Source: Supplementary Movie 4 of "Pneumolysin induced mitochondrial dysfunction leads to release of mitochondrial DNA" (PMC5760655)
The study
The authors expose cultured human alveolar epithelial cells and living human lung tissue explants to Streptococcus pneumoniae or to purified pneumolysin (PLY), a pore-forming toxin, and use live imaging to examine mitochondria and cell state.

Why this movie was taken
It is the toxin-treated counterpart of a movie of unstimulated lung tissue. Tumour-free human lung tissue from surgery was stimulated with 1 µg/ml PLY for 1 h; whether the clock starts exactly at the end of that hour is not stated. Single panel, time-lapse spectral confocal imaging of alveolar epithelial cells, with overlapping spectra separated by linear unmixing. Cyan: mitochondria (MitoTracker Orange). Magenta: caspase-3/7 sensor, which reports caspase-3/7 activity. Grey: tissue autofluorescence. All colours are pseudocolours. The printed clock runs from 0 to 390 s. Scale bar 5 µm.

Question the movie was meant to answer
What do the mitochondria look like and how do they move in toxin-treated lung tissue, and is there caspase-3/7 signal, and where?

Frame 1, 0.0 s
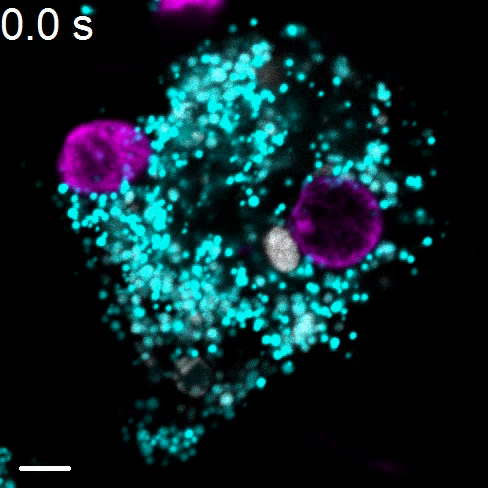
The alveolar epithelium lines the lung's air spaces and depends on mitochondria for ATP and calcium handling. In healthy epithelial cells these organelles are typically threads that fuse, divide and travel along microtubules. Pneumolysin binds membrane cholesterol and assembles into large pores, letting calcium in and potassium out. The experiment asks what this does to mitochondria in native tissue, and whether executioner caspases become active.

After toxin exposure, the mitochondria here are already fragmented: MitoTracker marks hundreds of separate or clumped round bodies, mostly around 1 µm across, with almost no threads. Calcium overload with swelling or excess fission could produce this. The dye persists in these bodies, but that alone does not prove that they still hold a membrane potential.

The caspase-3/7 sensor labels two round, nucleus-like bodies, one much more strongly, and part of a third at the field's edge. Signal follows the rim and internal patches, as expected if the sensor's released dye binds chromatin. Yet the two complete nuclei, about 9 µm wide, are neither shrunken nor broken up as in late apoptosis. Caspase activation is the direct reading, though dye entry through damaged membranes might contribute. The autofluorescent oval beside one nucleus is unidentified. Motility cannot yet be judged.

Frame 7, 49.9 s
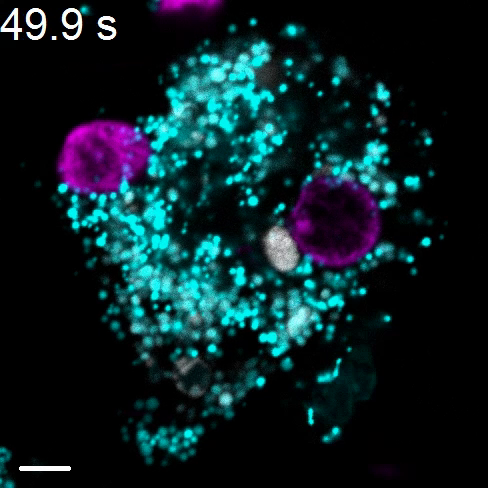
The resident epithelial mitochondria are essentially static: away from the margin the same round bodies keep their places for 50 s, with no clear directed transport, fusion or division. Lost ATP, high calcium or damaged microtubule tracks could each cause this arrest. Caspase-3/7 signal keeps its nuclear pattern and shows no build-up: the brighter nucleus loses about 5%, the weaker about 15% and the partial third about a quarter. Bleaching or slight focus change is likelier than falling caspase activity, because cleavage of the sensor is not reversed.

A different cell enters from beyond the field after about 10 s and reaches the epithelial margin by 49.9 s, advancing roughly 10–15 µm in 40 s. Its sparse mitochondria include short rods and a bent thread, and rearrange around a faint, lobed body as it advances, which favours active crawling over passive drift. Such speed and few mitochondria suggest a leukocyte, probably a neutrophil, though no marker identifies it. It shows no caspase-3/7 signal, so not every cell here is visibly injured; its toxin exposure is unknown.

From about 40 s, mitochondria at the nearest margin shift by a few tenths of a micrometre or leave the focal plane, probably because the arriving cell pushes on them. The adjacent nucleus has not yet moved measurably.

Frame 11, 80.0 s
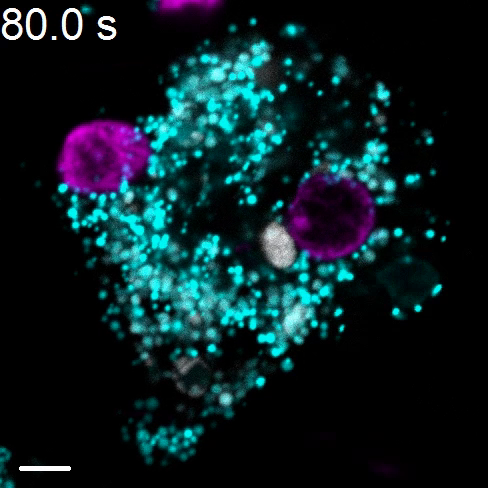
The visiting cell keeps crawling along the epithelial margin and ends beside the less strongly labelled caspase-positive nucleus. It covers roughly 7 µm in the first 10 s, then only about 2 µm in each of the next two, as its faint body changes from lobed to compact. The slower pace fits leukocyte crawling elsewhere; the first step may be exaggerated by shape change or a shift in the optical section. Its few visible mitochondria now lie mostly at the rear and flank, perhaps carried behind an actin-rich front, and it still lacks caspase-3/7 signal.

The epithelium yields mechanically. The nearby nucleus, its autofluorescent neighbour and some margin mitochondria shift up to about 1 µm away from the visitor, while distant mitochondria and the brighter nucleus stay put. This local pattern supports pushing rather than stage drift or motor-driven transport. Epithelial mitochondria remain round and otherwise immobile, and caspase-3/7 signal is essentially unchanged, so contact brings no visible rise in caspase activity within 30 s.

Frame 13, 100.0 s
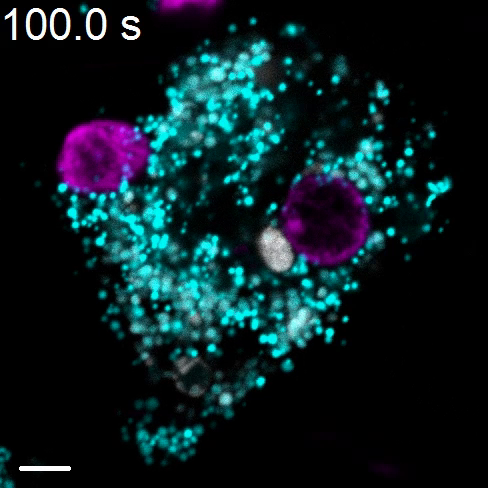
The visiting cell turns and crawls on along the outer side of the less strongly labelled nucleus, advancing about 2.5 µm in the first 10 s and 4 µm in the next. Its faint body then shrinks and dims, probably as it slips over or under the epithelium and partly leaves the optical section. A cluster of short, bent mitochondria now appears ahead of the body. Their shape matches the visitor's, so a front free of mitochondria is not a stable feature; they could instead be displaced epithelial mitochondria.

The epithelium's displacement changes direction with the visitor's position. Earlier pushed inward from below, the nucleus and its autofluorescent neighbour now shift about 0.5 µm inward and downward, while margin mitochondria the visitor has passed move back outward, through elastic recoil or nuclear displacement. This strengthens the pushing explanation.

Distant mitochondria remain round and static, and the caspase-3/7 pattern is unchanged, so this local movement does not show recovered mitochondrial transport.

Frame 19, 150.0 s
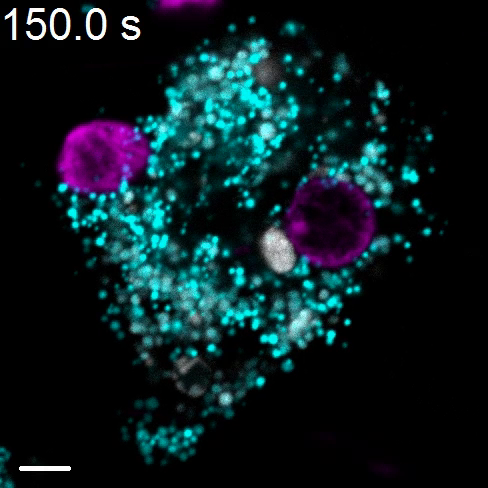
The visiting cell leaves the optical section: by 110 s its faint body and the bent mitochondrial cluster have vanished together. That joint loss favours the cluster having belonged to the visitor rather than being displaced epithelial mitochondria. The epithelium then relaxes: the less strongly labelled nucleus moves about 0.5 µm back outward, with nearby margin mitochondria shifting too, as expected of elastic recoil once the push eases.

A second disturbance develops deeper in the epithelium. Hazy mitochondrial signal appears above this nucleus from about 120 s and fades by 150 s, while a bright round body nearer the upper mitochondrial cluster strengthens from about 130 s. Between 140 and 150 s, many round mitochondria and an autofluorescent body sharpen there together. Such collective change suggests tissue tilting or lifting through the focal plane, perhaps because the visitor is crawling above or below it, though no cell body shows this. Stage focus drift is less likely, as the brighter nucleus and lower mitochondria stay sharp and static.

Caspase-3/7 signal stays confined to the same nuclei and is steady in the two complete ones. The partial third nucleus continues a gradual fade, to about half its signal at the start, probably by slowly leaving the optical section or bleaching.

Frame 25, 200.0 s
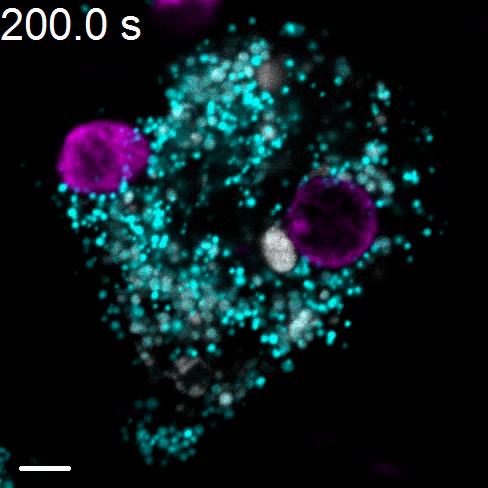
The upper epithelium resettles unevenly rather than simply tilting back. Between 160 and 170 s, mitochondria at the inner edge of the upper cluster blur together, as if leaving the optical section. Yet the autofluorescent body beside the cluster brightens by about two-thirds between 150 and 180 s and stays bright, and the bright round body nearby keeps most of its autofluorescence to 200 s. Neighbouring parts thus pass through focus in different ways, which points to local deformation or rotation rather than these organelles losing membrane potential or dye. The departed crawling cell may still be disturbing the tissue from outside the section, but does not reappear.

From about 190 s, the third caspase-positive nucleus shows more of itself at the field's edge: a dim extension reaches about 1.3 µm farther toward the epithelium by 200 s. Movement or tilting of that nucleus is likelier than new caspase activation, because its signal gains area while the part already visible does not brighten.

Elsewhere, mitochondria remain round and hold their places, and the two complete nuclei keep their size and caspase-3/7 pattern; the displaced one recoils by another 0.2 µm. Without the visitor pushing, the epithelium shows almost no organelle movement of its own, which strengthens the case for arrested transport.

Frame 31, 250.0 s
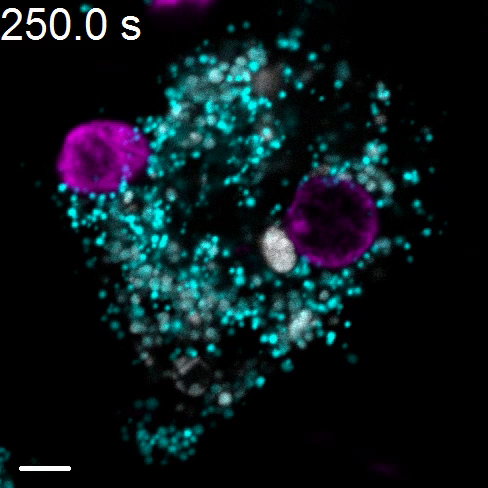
A crawling cell probably passes the upper epithelial margin. At 230–240 s, elongated and then curved, loop-like mitochondria appear just outside it, unlike the round epithelial ones, with only a faint haze between them; most are gone or faint by 250 s. Their shape and rapid turnover match the earlier visitor's mitochondria, so this may be the same cell returning or a second one, though no clear body outline is visible. Epithelial mitochondria being carried through the focal plane remain possible.

The epithelium again yields locally. A pair of margin mitochondria beside the newcomer moves inward by about 1 µm between 220 and 250 s. The autofluorescent body by the upper cluster shifts about 0.4 µm along with this and loses nearly 40% of its signal between 220 and 240 s, as it is probably pressed partly out of the optical section. Mitochondria farther away and both complete nuclei stay put, favouring a push over drift or renewed motor transport.

The third caspase-positive nucleus loses the dim extension it had gained. That reversal supports tilting or movement rather than new caspase activation. Caspase-3/7 signal in the two complete nuclei is essentially unchanged.

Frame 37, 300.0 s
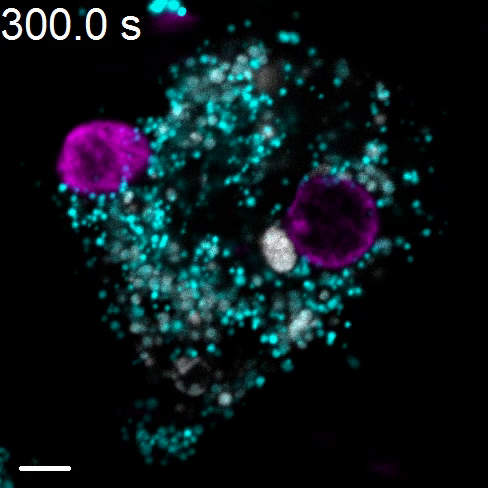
A crawling cell is probably active again just outside the upper epithelial margin. A few new mitochondria appear there by 270–280 s, and at 290 s thin, threadlike ones span about 7 µm along a faint haze, quite unlike the round epithelial bodies. By 300 s the threads have gone, and a bright mitochondrial clump appears roughly 10 µm away, beside the third caspase-positive nucleus. If this is one cell, much of that jump probably reflects a change of shape or focal plane, since 1 µm/s is fast even for a neutrophil. The clump could also belong to the third nucleus's own cell.

That nucleus doubles its visible signal at 290 s by gaining area without a brighter peak, then dims at 300 s, with its visible part shifted toward the epithelium as the clump appears. This suggests it is being pushed or rotated through the section, so neither change is evidence of altered caspase activity.

The epithelial margin recoils as the threads leave: the pair of margin mitochondria earlier pushed inward moves about 0.8 µm back outward between 280 and 300 s. Farther in, mitochondria remain round and static despite threadlike, mobile ones next door, and the two complete nuclei keep their caspase-3/7 pattern.

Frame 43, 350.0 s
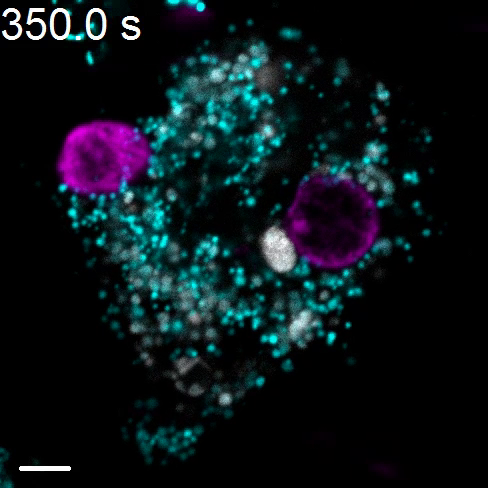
The cell or cells beyond the upper epithelial margin keep remodelling, while the epithelium finishes relaxing. The bright mitochondrial clump dims to a haze at 310 s but is bright again by 320 s. The third nucleus's caspase-3/7 signal vanishes at 310 s and stays almost absent until 340 s, regaining about a fifth of its 290 s level by 350 s as the clump begins to fade.

From 320 s the clump and the nuclear signal therefore do not return together. That favours a crawling cell pressing the nucleus out of the optical section, although the clump could still belong to the nucleus's own cell. Loss of caspase activity is an unlikely explanation, because the sensor's released dye would not disappear from chromatin in 10 s and then come back.

Bright, elongated mitochondria also spread along the field's edge at 320–330 s, and by 350 s separate rod-shaped ones appear outside the brighter nucleus, probably part of a cell moving that way.

Margin mitochondria recover about another 0.3 µm outward, completing most of their recoil. Elsewhere the epithelial mitochondria remain round and fixed, and the two complete nuclei keep their caspase-3/7 pattern.

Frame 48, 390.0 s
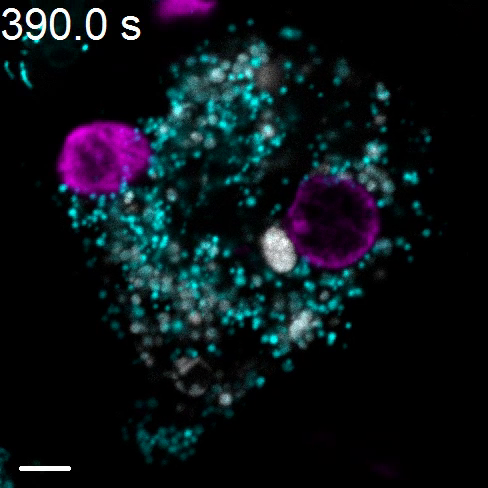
A mobile cell outside the brighter nucleus reveals its body: a faint, rounded or lobed outline appears from about 370 s and is clear by 380 s, accompanied by long, curved mitochondria on its far side. These threads lie where none were at 350 s and change shape between frames, resembling the first visitor's mitochondria. The cell is probably a crawling leukocyte, either the same one or another, and shows no caspase-3/7 signal.

The third nucleus brightens and widens at every step from 360 s as the mitochondrial clump beside it fades away. A passing cell that pressed on the nucleus and then released it fits this opposite timing. The signal ends close to its level at 0 s, so return to the optical section explains the brightening without any rise in caspase activity.

The epithelial mitochondria finish round and nearly immobile after 390 s, beside two complete nuclei with lasting, unfragmented caspase-3/7 patterns. Threadlike mitochondria in the mobile cell show that fragmentation is not an imaging limit. In the companion recording of unstimulated lung tissue, the epithelial mitochondria are long threads that rearrange within 50 s, which supports, though with one field each does not prove, that pneumolysin caused the rounding and arrest seen here.

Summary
Alveolar epithelial cells need mitochondria for ATP and calcium handling; pneumolysin pores let calcium in, which can fragment and arrest these organelles. Here fragmentation is complete by 0 s, so its onset is not seen. Round, MitoTracker-labelled bodies remain nearly immobile until 390 s, without clear fusion, division or directed transport. MitoTracker signal falls by about 60%, which could mean bleaching, dye loss or falling membrane potential. Two complete nuclei keep unequal caspase-3/7 signal and do not shrink or fragment: the weaker loses about a fifth by 80 s and then holds, while the brighter ends about 10% above its start.

Most visible movement comes from other cells. Between about 10 and 110 s, a crawling cell, probably a leukocyte, follows the epithelial margin and presses on the less strongly labelled nucleus, which shifts about 1 µm and then partly recoils, staying about 0.4 µm displaced. From 230 s, elongated mitochondria come and go beyond the upper margin, which is pushed inward about 1 µm and recoils by 310 s; by 370–390 s a faint cell body accompanies them. A third nucleus at the field's edge fades, disappears at about 310 s and returns to its starting level by 390 s, probably by moving through the optical section.

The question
Epithelial mitochondria are round and fragmented, separate or clumped, and essentially static. Away from the disturbed margin about nine in ten bodies still have one within 0.3 µm of the same place 50 s later. Small collective shifts near the visitor, as at 80 s, are passive. In the companion movie of unstimulated tissue, mitochondria are long, branching threads, and only about one in six and one in two mitochondrial peaks meet that test in its two cells, although these cells also change shape. The contrast supports pneumolysin as the cause of rounding and arrest, but it rests on one field each. Caspase-3/7 signal is present in two complete nuclei and a partial third. It lies at the nuclear rim and in internal patches, and shows no new wave of activation in 390 s. Dye entry through damaged membranes could contribute to it. The unstimulated movie displays no caspase channel, so it cannot tell whether the toxin caused this signal, and neither movie shows when any change began.

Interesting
1. Mobile cells keep threadlike mitochondria beside fragmented epithelium (290, 390 s). Human neutrophils normally have networked mitochondria (PMC9447286), yet they lyse more readily in pneumolysin than cultured alveolar epithelial cells do (PMC5125098). Intact crawling cells may therefore have met less toxin, repaired their pores, or not be neutrophils. I am confident of the contrast, but not of leukocyte identity or cell number. Test with CD45 and neutrophil markers, labelled toxin and volumetric imaging.

2. MitoTracker dims by about 60% here but about 20% in the unstimulated movie, while many round autofluorescent bodies remain and look more prominent. Pneumolysin depolarises mitochondria in a portion of cultured alveolar cells (PMC8100145), so continuing loss of potential or dye is possible, but laser settings may differ. Some bodies counted as mitochondria may be lysosomes, lipofuscin or, in type II cells, lamellar bodies. The dimming is clear; its cause and their identity are speculative. Test with TOM20, LAMP1 and ABCA3 staining, and a potential-sensitive dye with bleaching controls.

3. The complete caspase-positive nuclei differ strongly in brightness yet stay intact. They may be at different early or sublethal stages, or take up dye unequally. The difference is clear; its cause is not. Test with a caspase inhibitor, a membrane-impermeant DNA dye, cleaved caspase-3 staining and imaging over hours.

